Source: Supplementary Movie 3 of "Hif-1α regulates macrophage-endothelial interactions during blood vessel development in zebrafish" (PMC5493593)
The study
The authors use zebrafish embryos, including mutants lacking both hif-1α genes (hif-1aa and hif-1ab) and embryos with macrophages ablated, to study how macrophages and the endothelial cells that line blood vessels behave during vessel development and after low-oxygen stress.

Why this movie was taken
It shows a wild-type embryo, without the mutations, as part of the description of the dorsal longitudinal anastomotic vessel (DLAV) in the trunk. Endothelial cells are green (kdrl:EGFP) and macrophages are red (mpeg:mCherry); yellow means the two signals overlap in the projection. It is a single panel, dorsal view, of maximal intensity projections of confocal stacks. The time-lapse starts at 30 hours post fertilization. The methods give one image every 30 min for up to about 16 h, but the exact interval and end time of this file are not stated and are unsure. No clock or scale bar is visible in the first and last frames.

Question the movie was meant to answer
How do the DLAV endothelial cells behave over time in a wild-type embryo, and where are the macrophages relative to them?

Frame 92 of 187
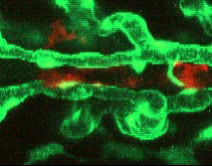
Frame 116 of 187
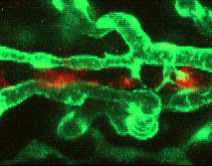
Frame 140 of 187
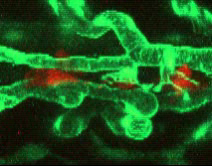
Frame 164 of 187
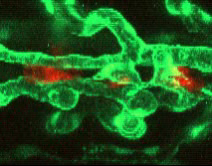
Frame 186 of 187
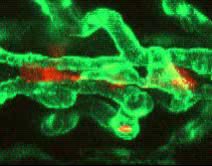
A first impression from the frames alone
The far tube separates into two segments while the new cross-branch lands beside the break. Frames show: this tube stretch looks continuous at about 59-106. At 112-117 the distal segment has a rounded end wall with an internal line. By 164-186 the stretch is very dim and the distal segment stays attached to the broad foot of the first sprout. Established knowledge: vessel segments with low flow can regress when a parallel route opens. Inference: the segment may be switching its supply from its own side to the opposite tube, so bridge formation and pruning could be coupled. A dark band sat at a similar place at about 32-53, so this may be a weak boundary between units from neighbouring intersegmental vessels that closes, opens and closes again.

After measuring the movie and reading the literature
A short vessel link dims beside a cross-bridge
In one normal zebrafish embryo, one short stretch of a back vessel slowly dims after a new cross-bridge lands beside it, but no break or change of blood flow is shown, a second bridge in the same film has no such effect, and part of a mutant's vessel dims without any bridge.

What cannot be shown comes first: the movie has no flow, dye or junction signal, so a change of blood supply is untested; no clean gap appears; and the link between bridging and fading holds at 1 of 2 bridges in one embryo.

The two dorsal vessels begin as parallel tubes, and cross-bridges later join them into a plexus. A sprout from the upper tube reaches the lower one at about frames 92-97 and becomes a broad bridge by 164-186. The first reader saw the lower tube break beside it.

About 30 real images exist, each repeated about six times. I measured the weakest point of the wall between the side-branch ring and the distal segment. It was 103-140 from frame 35 to 95, 72-109 from 107 to 167, and 48 at 185, with outside tissue near 20. Background removed, the neck kept 0.40 of its signal while seven other windows on both tubes kept 0.88-1.25. So the dimming is real in the projection, local, and not bleaching. The best-fitting step is near frame 113, after contact, but the decline is gradual and later steps fit almost as well.

Three results weigh against the interpretation. Intact far tube on the other side of the ring reads 65-104 throughout, so the neck is unusually dim only in the last two images. The tube below the second bridge does not fade (0.92). In the hif-1α mutant, where no bridge forms, 2 of 12 windows fell to 0.51 and 0.58, though those windows were not drift-corrected. The mutant is therefore not a clean negative. A faint wall also persists at the neck to the end, although its interior then matches the tissue hole between the bridges. The early dark band is a narrow slot beside a still-linked wall, so repeated closing and opening is unsupported.

Local thinning or early regression is the best single reading, at about 45%. Stretching, as the coil shifts further than the distal segment, and depth or overlap in a projection are nearly as likely together.

The paper shows crops of what appears to be this event in Fig. 6a without comment and reports vessel regression only at 60-72 hpf; its model figure draws no bridge-linked pruning. Sprout joining followed by thinning and detachment of the neighbouring stretch is established in the eye, and DLAV gaps from regressing links are known, occasionally in controls. What remains is one incomplete, possible example of a known process.

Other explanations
1. Stretching and reshaping without regression (about 25%). For: coil moves about 19 px left and distal segment about 11 px between frames 89 and 185 (noisy); intact tube is as dim as the neck until frame 173. Against: final values fall below intact tube.
2. Depth, overlap or shading (about 25%). For: maximum projection; early neck brightness may come from the overlying ring and coil, which then move away; mutant windows also change without a bridge. Against: seven other windows in the movie are steady.
3. Bleaching or display scaling (under 5%): against, steady windows.
4. Weak boundary that closes, opens and closes: not supported; a lasting partition at the ring wall is not excluded.
5. Bridge-coupled supply switch: a cause, not a rival form of thinning; 1 of 2 bridges, no flow data (about 10%).

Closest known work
Nearest: PMC3795766 (Kochhan 2013; passages opened). Zebrafish eye: a new sprout joins a perfused tube, then the neighbouring stretch loses flow, becomes one-celled and detaches. Same proposed order; it has flow, junction and detachment data, which this movie lacks.
PMC8977097 (Svep1 2022; passages opened): same vessel; gaps at 48 hpf mostly by regression of existing links in svep1 mutants; 2.6% gaps in wild-type siblings and 6% in control morphants, under tricaine. No left-right bridge.
PMC4401649 (passages opened): pruning steps in subintestinal veins.
PMC3419171 (passages opened): low-flow pruning in brain loops.
PMC4401640 (abstract only).
PMC5493593 (source; opened).
Left as new: only a possible coincidence of bridging and local thinning in the DLAV, n=1.

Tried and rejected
Dim-zone length by a fixed threshold: ring edge mis-tracked in the last three images, not used; replaced by hand-corrected edge positions, a choice that adds uncertainty. Timing frames against Fig. 6a by eye gave uneven intervals, so no hours are quoted. Macrophage in the neck: median red 18-24 over frames 77-185, none seen there. My first claim that the mutant was a clean negative is withdrawn after a check.

